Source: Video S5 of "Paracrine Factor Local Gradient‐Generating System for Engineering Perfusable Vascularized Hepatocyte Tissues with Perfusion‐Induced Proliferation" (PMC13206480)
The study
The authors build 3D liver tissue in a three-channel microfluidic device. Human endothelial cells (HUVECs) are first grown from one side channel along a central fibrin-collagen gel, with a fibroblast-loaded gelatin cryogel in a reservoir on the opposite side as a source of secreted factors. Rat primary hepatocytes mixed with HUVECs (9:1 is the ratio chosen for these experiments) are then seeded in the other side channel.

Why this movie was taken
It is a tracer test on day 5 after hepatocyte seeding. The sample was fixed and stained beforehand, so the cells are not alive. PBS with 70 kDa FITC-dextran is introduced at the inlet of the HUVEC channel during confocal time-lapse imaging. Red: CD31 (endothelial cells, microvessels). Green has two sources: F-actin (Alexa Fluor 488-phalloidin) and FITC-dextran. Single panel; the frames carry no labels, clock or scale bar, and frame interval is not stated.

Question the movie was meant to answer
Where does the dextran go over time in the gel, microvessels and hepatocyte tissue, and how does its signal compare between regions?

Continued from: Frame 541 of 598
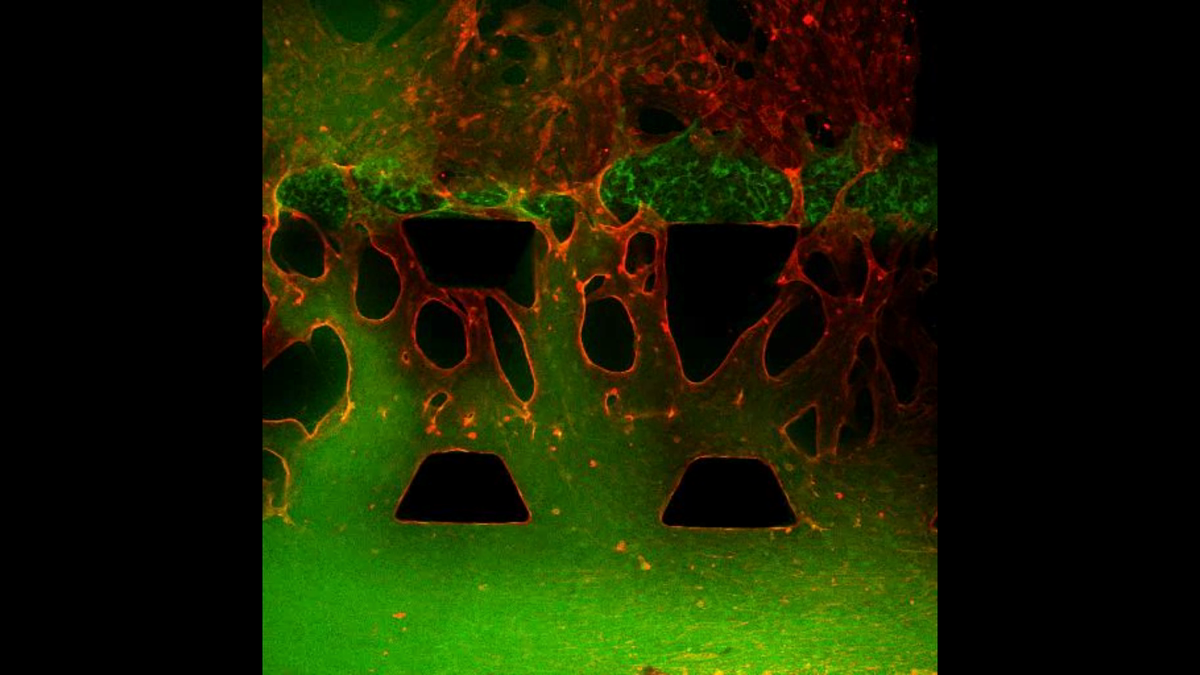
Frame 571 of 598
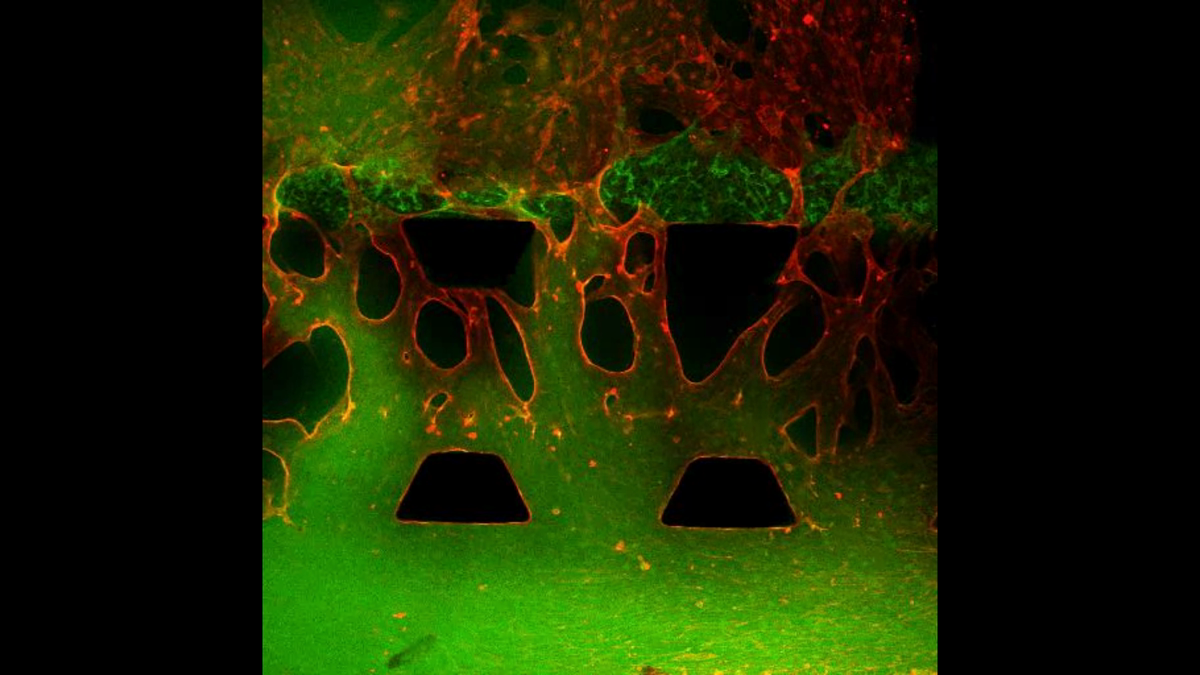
The vessel network is still loading: dextran rises only about 5% in the HUVEC channel but 12-17% in the main streams and nearly 20% at the third opening, which still trails. Signal beyond the hepatocyte clusters also deepens on the leading side, so tracer is probably still crossing the tissue.

The gel is now clearly permeated, though unevenly. The small island by the first mouth reaches about 60% of its lumen's gain; the near edge of the large island, the narrow island and the wedge beside the post next to the leading clusters reach about 40-50%; the large island's core and other islands much less. The solid posts stay black even next to bright lumens, so sideways blur cannot explain this, and slow leakage across the fixed endothelium is more likely, though dextran in vessels above or below could also contribute. The wedge supports the reading of residual gel beside the post. The tapered tip on the other post beside the hepatocytes also carries a faint signal while its post has none, so it too is probably gel, less well supplied.

The hepatocyte clusters on the leading side are about a quarter above their F-actin baseline, only half that at the core of the first cluster, while clusters farther along have gained only a few percent. Entry between cells and signal from tracer above or below cannot be told apart.

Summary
HUVEC-lined microvessels link the HUVEC channel to the hepatocyte side, running around islands of residual gel. Because the tissue was fixed, only flow and diffusion could move the dextran. The movie consists of 20 scans, each held for 30 frames, so events are timed only to the nearest scan and real times are unknown. No tracer was visible through frame 181, probably because it had not yet been delivered. It appeared at the channel's outer strip at 241, filled the outer channel at 271, and by 301 had entered one vessel opening as a tongue, with a fainter one between the posts. At 331 one stream had rounded the large island, and in the same scan dextran appeared beyond the hepatocyte clusters as a patch with no visible in-plane link to it; by 361 a central stream had reached the clusters. From 391 to 571 these routes loaded further and the third opening lagged. The gel islands filled slowly from their edges, while the solid posts stayed black. Vessels, gel and far side were still rising at 571.

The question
Dextran goes from the HUVEC channel into the microvessels, appears beyond the hepatocytes, and more slowly enters the gel. At 571, taking the channel's gain as 100%, the leading vessel has about 70%, the central one 45%, the third opening 30%, the space beyond the clusters 50% on the leading side and about 2% on the other, and the gel islands from about 3% to 40%. These are display intensities, and a tile boundary beyond the clusters exaggerates the contrast there. They show open, perfused lumens and a wall that slows but does not stop passage into gel.

Hepatocyte entry is unresolved. Clusters on the leading side end about a quarter above their stable F-actin baseline, while more distant ones gain about 3-4%. Phalloidin shares the dextran's detection channel, and tracer above, below or between cells could account for this. Fixation, unknown timing and changing supply prevent a permeability value or inference about living barrier function.

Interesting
1. The hepatocyte clusters are largely bypassed: tracer collects beyond them before the vessels just beneath them fill in the imaged plane, and actin-rich, canaliculus-like seams gain no more consistently than the cell bodies. Vessels above or below the plane probably carry it; tight packing or sealed junctions may keep 70 kDa dextran out of the clusters. Confidence is moderate for the bypass and low for the cause; z-stacks, far-red dextrans of several sizes and ZO-1/MRP2 staining in live tissue would test it.

2. The vessels fill unequally, though the difference narrows: the central stream rises from about 40% of the leading stream's gain at 391 to about 65% at 571. The hepatocyte side beyond the third opening still receives almost nothing, so neighbouring hepatocytes could have different supplies. The cause (inlet distance, resistance or pressure) is not shown; reversing the flow and tracking beads would separate these.

3. The gel gains tracer in a graded way, highest just inside the wall facing the stream and lowest at the large island's core, and its share of the lumen's signal rises with time. The wedge beside one post filled while the post stayed black. This supports slow leakage across or around the endothelium followed by diffusion. Confidence is moderate, since out-of-plane vessels could contribute; z-stacks and comparison with endothelium-free gel and unfixed vessels would test it.

